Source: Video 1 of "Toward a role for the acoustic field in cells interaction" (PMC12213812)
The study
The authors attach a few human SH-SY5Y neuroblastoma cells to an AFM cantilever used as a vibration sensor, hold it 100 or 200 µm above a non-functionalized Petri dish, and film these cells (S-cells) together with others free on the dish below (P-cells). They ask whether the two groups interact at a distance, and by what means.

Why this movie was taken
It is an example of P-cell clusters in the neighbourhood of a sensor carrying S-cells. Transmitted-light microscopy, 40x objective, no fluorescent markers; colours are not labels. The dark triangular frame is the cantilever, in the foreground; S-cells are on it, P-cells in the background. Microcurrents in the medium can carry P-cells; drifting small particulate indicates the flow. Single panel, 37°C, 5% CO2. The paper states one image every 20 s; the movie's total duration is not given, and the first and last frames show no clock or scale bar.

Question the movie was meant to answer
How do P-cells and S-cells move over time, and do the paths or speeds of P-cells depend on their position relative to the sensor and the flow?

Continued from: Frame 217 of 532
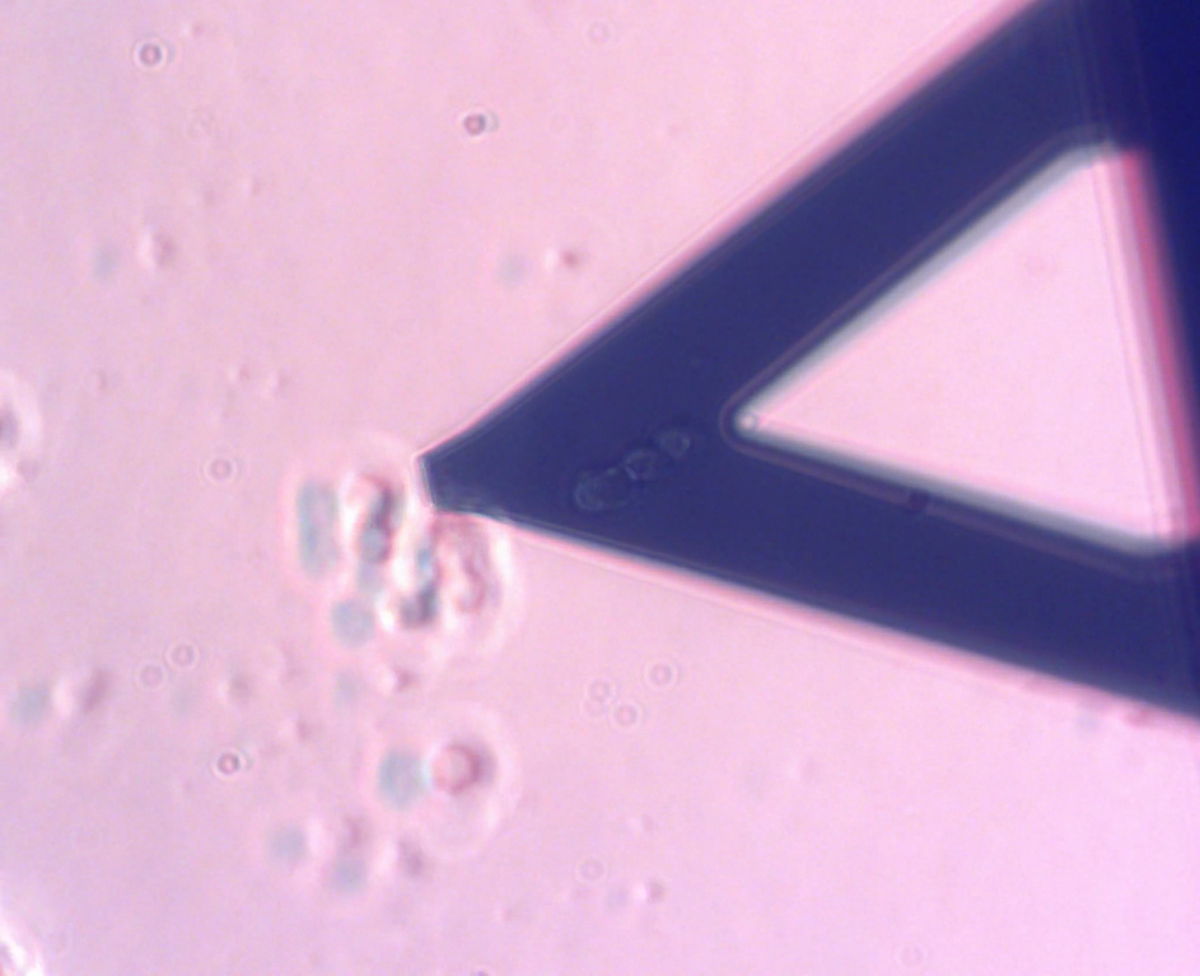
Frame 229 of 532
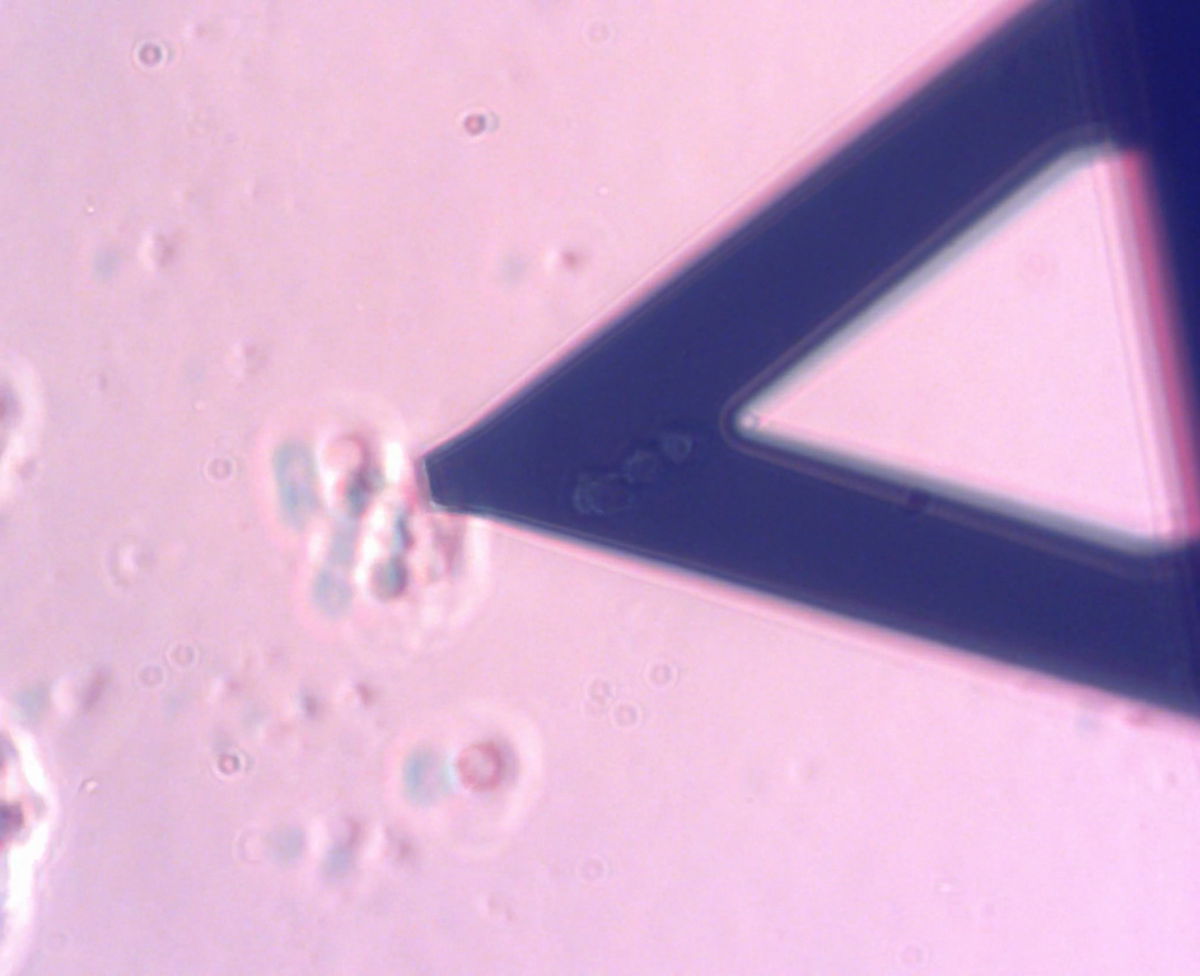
The P-cell aggregate slips past the sensor tip instead of settling beneath it. In a short fast phase, until about frame 223, it shifts across the front of the tip and slightly away from the cantilever base, drawing its mass partly out from under the lower edge, then almost stops. Its middle cells shuffle during that move and end as a more open chain below the upper pair. Loose but lasting contacts, probably cadherin-based, would allow such turning without separation.

The lower-arm cell moves mainly toward the cantilever base, then stalls at about frame 221. Such close timing with different directions suggests a brief, uneven microcurrent, with weak dish adhesion perhaps holding both afterward. Steady attraction to the tip fits less well, although small bodies nearby move little. At the far edge, another P-cell group comes further into view late.

The S-cells' end pair keeps one oval outline, so tighter contact fits better than a passing overlap. A thin strand joins it to the next S-cell. Adherent SH-SY5Y cells can form fine membrane bridges by protrusion or when touching cells move apart (PMC5322400); this strand could be such a bridge or a stretched contact.

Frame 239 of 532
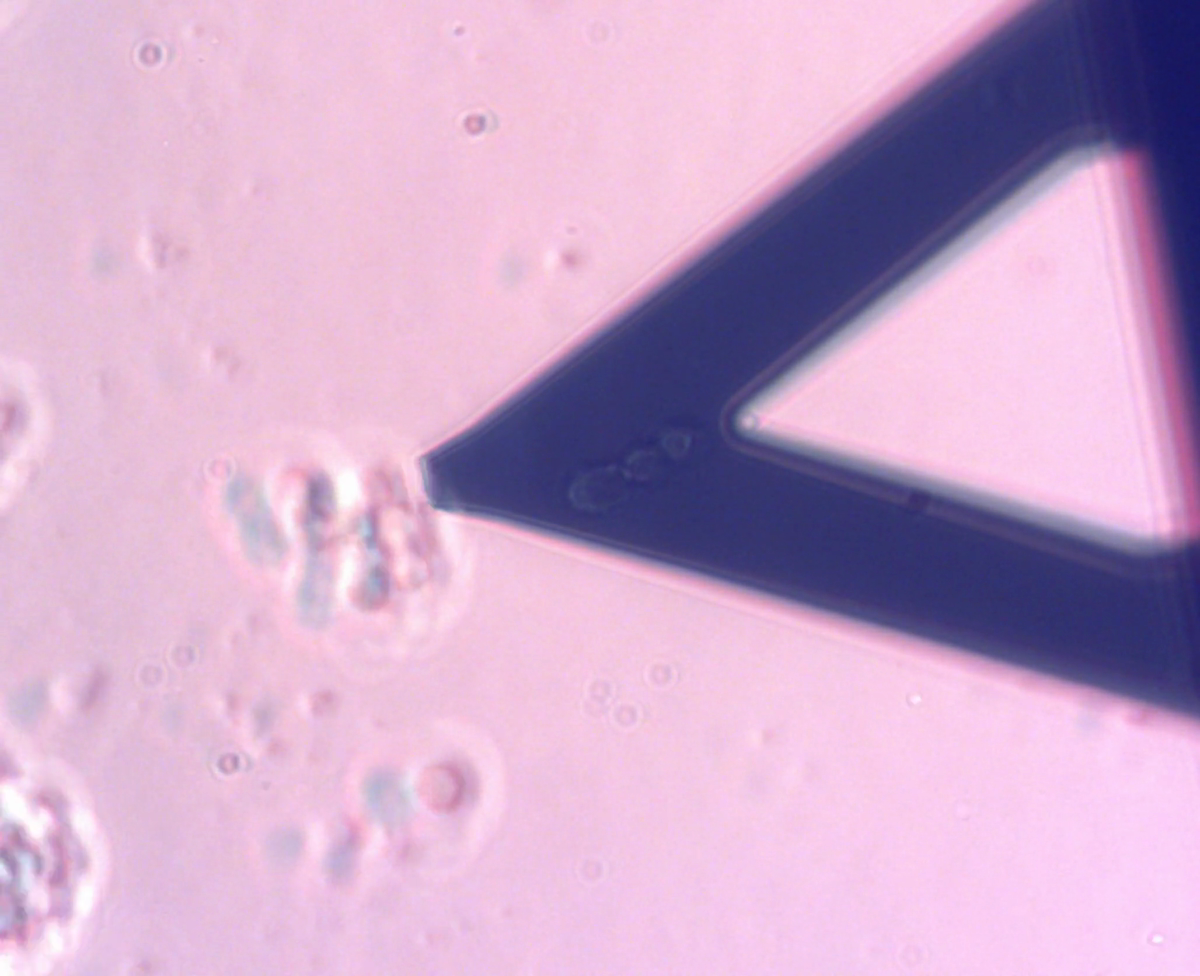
The P-cells nearest the sensor drift away from it, while a much larger P-cell group enters from the far side. The lower-arm cell reverses its last course, moving away from the cantilever base mostly before frame 234, then slowing. The aggregate creeps the same way, as do at least two small bodies, though others stay fixed. That shared direction supports a local microcurrent and again argues against steady capture by the tip.

The aggregate then reshapes, mainly after frame 237: its outer pair swings away from the tip and downward, cells on the tip side rise alongside it, and the lowest cell hardly moves. That cell may be a weak dish anchor around which the others turn, still held by contacts.

The edge group slips partly out of view, then comes in between frames 232 and 234 and stays, against its neighbours' drift. Uneven flow or rolling could explain this; P-cell attraction is possible but untested.

The S-cells' end body stays one oval, and the strand to its neighbour thins and gains a small bead, as if the contact were being stretched.

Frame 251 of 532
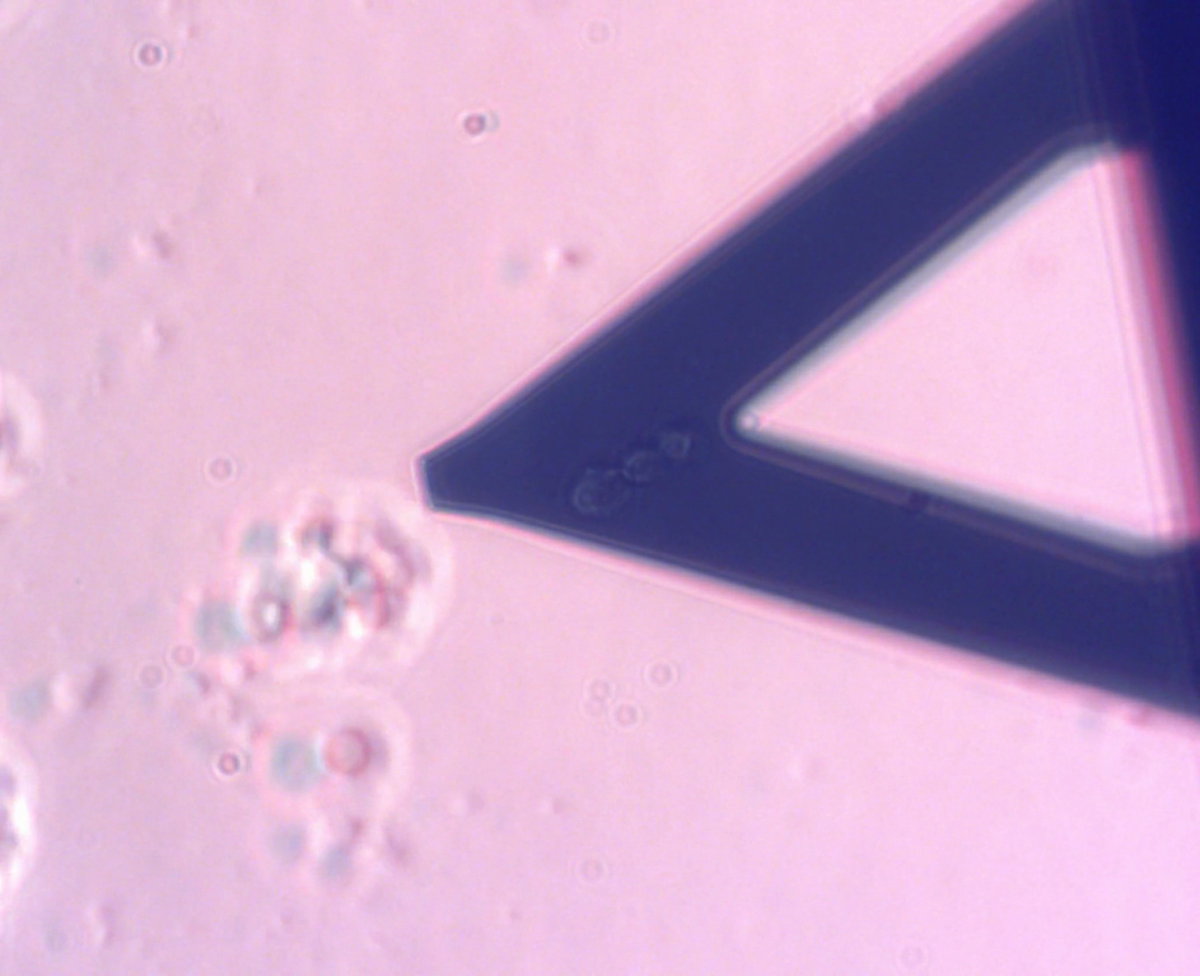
The lower-arm P-cell and the aggregate converge while both draw away from the sensor. From about frame 241 the cell drifts nearly two of its own diameters away from the cantilever base, passing small bodies that hardly move. Other small bodies beside it, and probably one on the far side of the tip, drift on a similar course, so a microcurrent explains its path better than attraction to the aggregate. The bodies that stay put are probably stuck to the dish or in slower fluid.

The aggregate almost rests until frame 247, then turns quickly: its outer cells swing down toward the lower-arm cell, and the chain folds into a rounder clump clear of the tip. Rolling while contacts hold, probably through cadherins, fits this speed better than slow compaction by cortical tension.

The edge group slips mostly out of view by frame 241, so my note that it "stays" described only a brief pause. The S-cells keep their row even as P-cells leave, but a narrow gap now separates the end body from its neighbour, bridged only by the thin beaded strand.

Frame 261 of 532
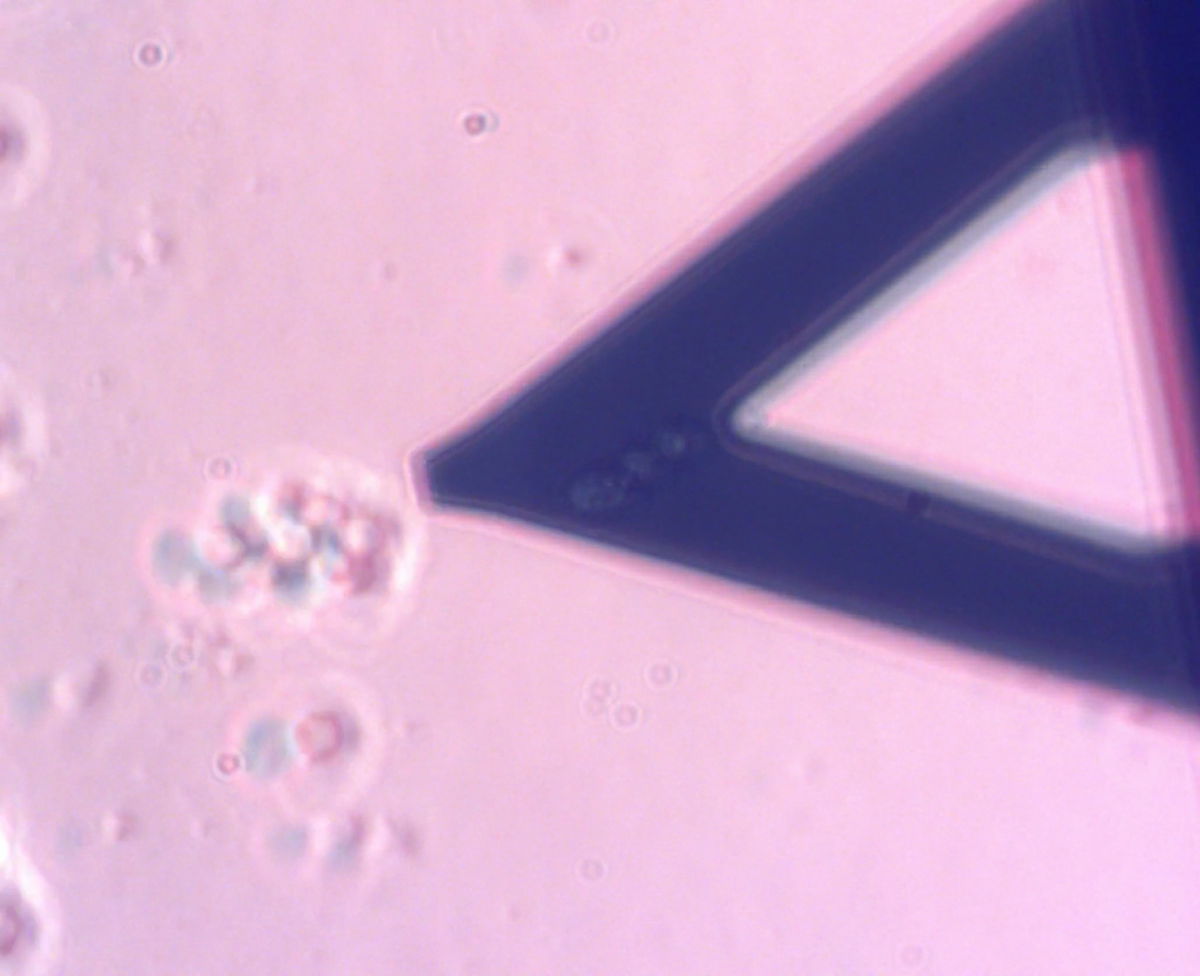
The aggregate and the lower-arm P-cell stop converging, and the gap between them widens. The lower-arm cell drifts away from the cantilever base until frame 253, then stalls. The aggregate drifts the same way more slowly, mostly until frame 258, and its outer cells spread into a longer clump without detaching.

At frame 260 the aggregate is smeared while the cantilever and stuck bodies stay sharp, so it is moving within a single exposure. By 261 it has shifted about one cell diameter across the front of the tip, toward the upper-arm side. Small bodies between it and the lower-arm cell rise too, and the cell itself rises less, while those below it stay put. This abrupt, graded motion fits a pulse of uneven flow or a jolt acting on loosely held cells better than attraction. At the far edge, one P-cell appears and a lower group shifts the opposite way, so the flow may be swirling.

The S-cells stay in place, the end body still tied to its neighbour by the strand. They fade only at frame 261, together with the cantilever edges, so this is probably focus or sensor height. A height change could also have stirred the medium, but that is a guess.

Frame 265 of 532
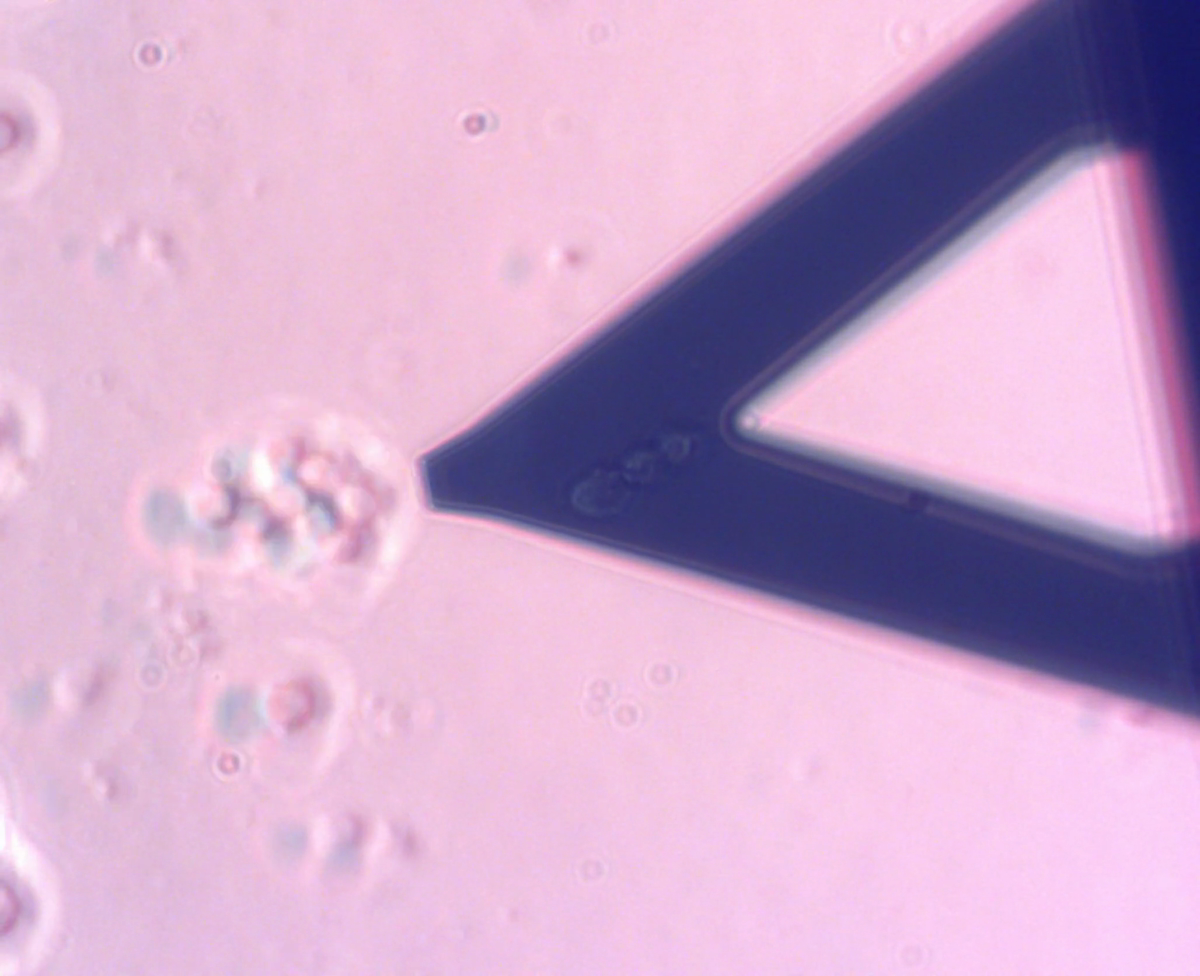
The free P-cells keep riding the same cross-flow, so the microcurrent I called a "pulse" has lasted. The aggregate shifts by most of a cell diameter toward the upper-arm side, fastest before frame 263 and then slower. It ends directly in front of the sensor tip, with its near edge slightly farther from it. Its cells hardly change places, so it now travels almost as one body, its contacts (probably cadherin-based) bearing the load.

The lower-arm cell covers a similar distance, also drifting away from the cantilever base, and makes its largest step at the end. A small body below it takes a similar course and also speeds up late. Because inert-looking particles share this motion, flow explains it better than attraction to the sensor. Other small bodies stay fixed, probably stuck to the dish.

The S-cell row regains its outlines in the same positions as the cantilever edges sharpen, confirming that its fading was optical. The thin strand is no longer distinct by frame 265; a small knob remains on the end body's rim, so the strand may have been drawn in or broken.

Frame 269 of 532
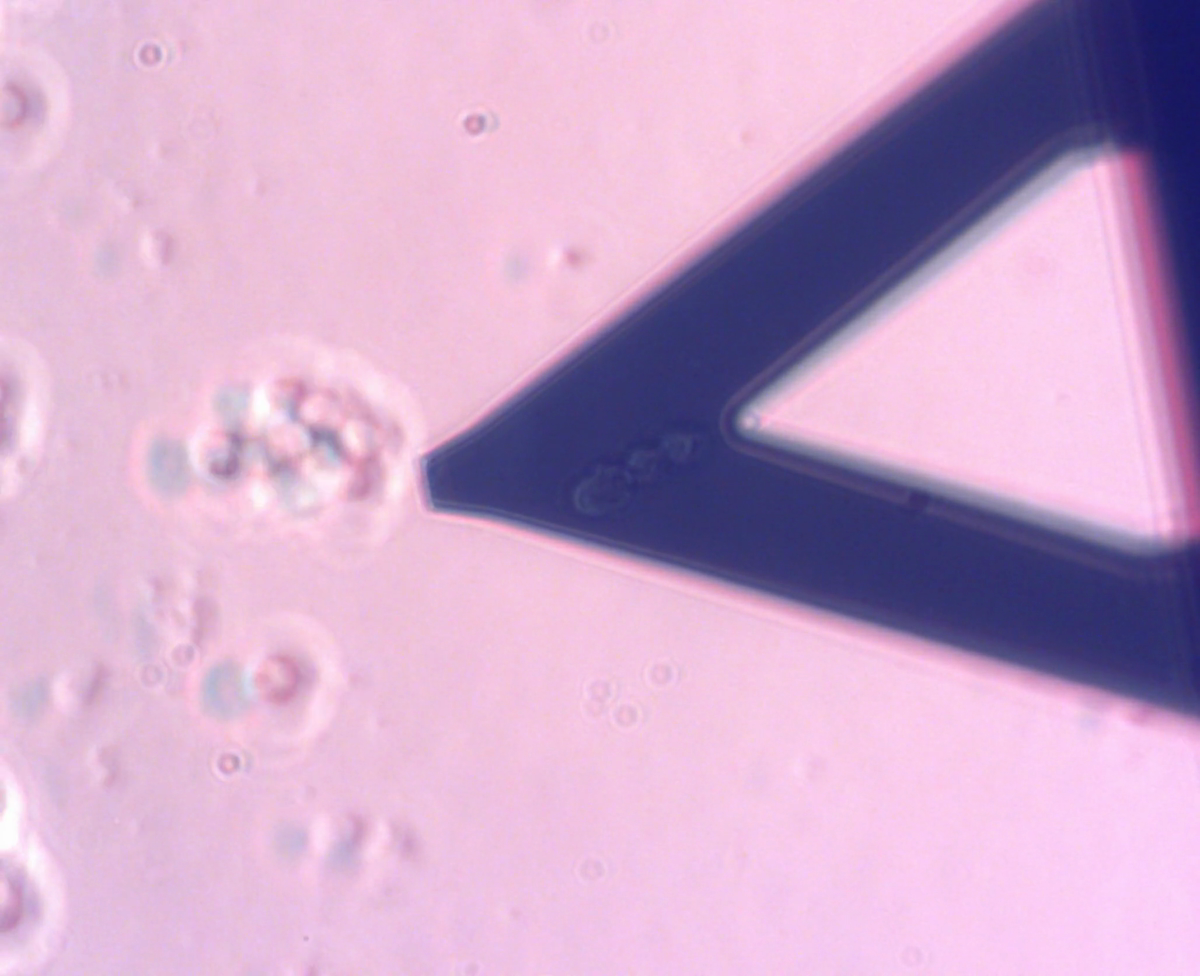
The same cross-flow probably keeps carrying the P-cells, and the aggregate now passes the sensor tip rather than stopping in front of it. It moves about another cell diameter toward the upper-arm side, quickly until about frame 267, then nearly halts by frame 269. Its near edge stays about as far from the tip, so this is passage across the front, not approach.

The lower-arm cell takes the same general course about half as far, while still edging away from the cantilever base. Two P-cell groups at the far edge also rise, so the shared drift now reaches well beyond the sensor, which favours flow over attraction. Several small bodies remain fixed, probably stuck to the dish.

As the aggregate slows, a cell on its underside fades from view and its neighbours shift slightly. Partial rolling is a likely reason, with contacts holding the mass together; a temporary catch on the dish could explain the slowing. The S-cells keep their row, with no clear response.

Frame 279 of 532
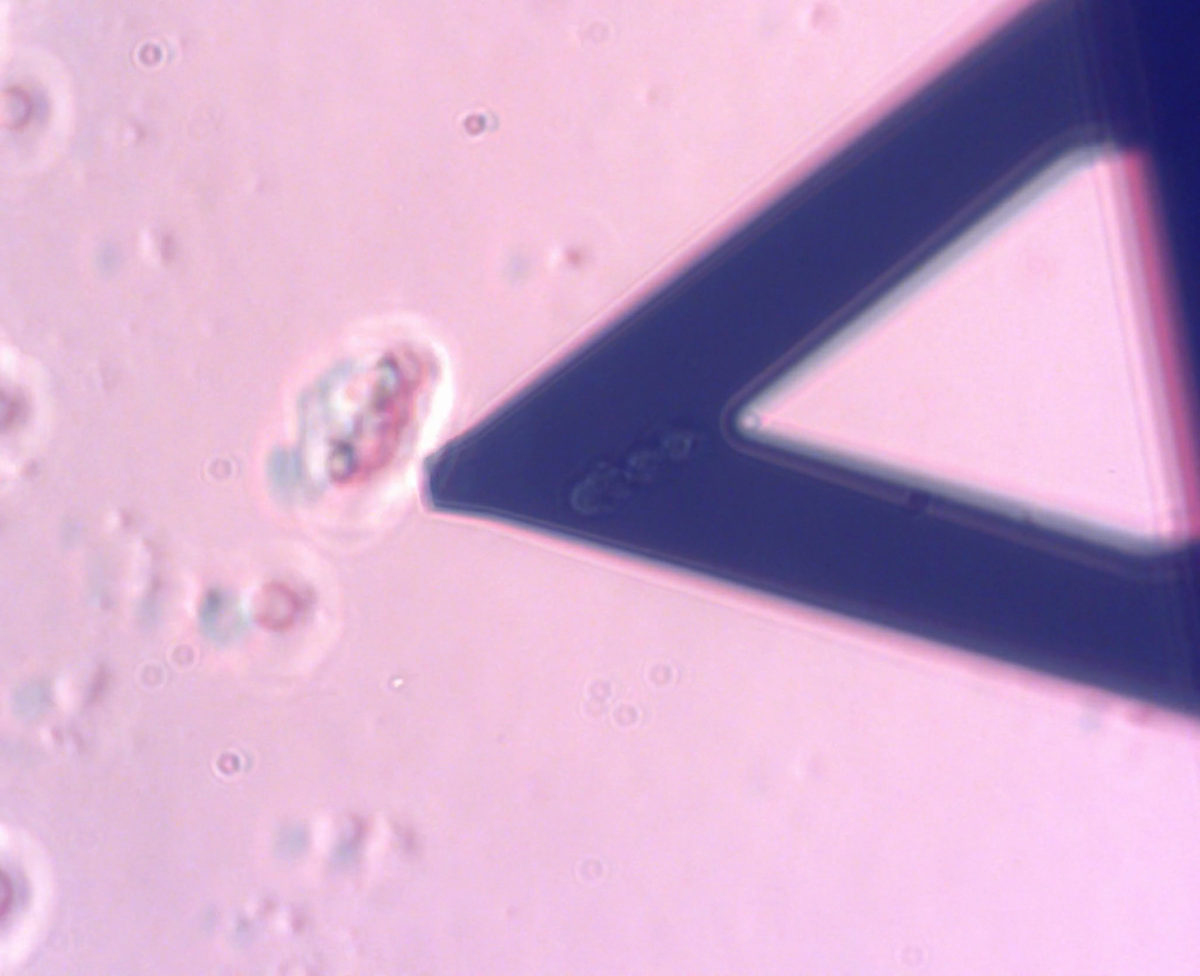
The P-cell aggregate pivots beside the sensor tip, so my "passes the tip" was premature. It barely moves until frame 271 and rises slightly by 272. By frame 274 it has swung its long axis from pointing at the tip to lying across it, closing its gap with the tip in projection. It then settles back slightly, narrows, and rocks between oblique and upright from frames 276 to 279. Such fast, reversible reorientation fits rolling or tipping in uneven flow, perhaps around a weak dish anchor, better than contraction. The cells stay together, probably through cadherin contacts.

The lower-arm cell moves later, mostly between frames 274 and 276, by about one diameter toward the upper-arm side, then stalls. Nearby small bodies drift the same way while others stay fixed, so a microcurrent probably still acts. The aggregate's step toward the tip leaves attraction possible, but this cell does not share it. The S-cell row changes little.

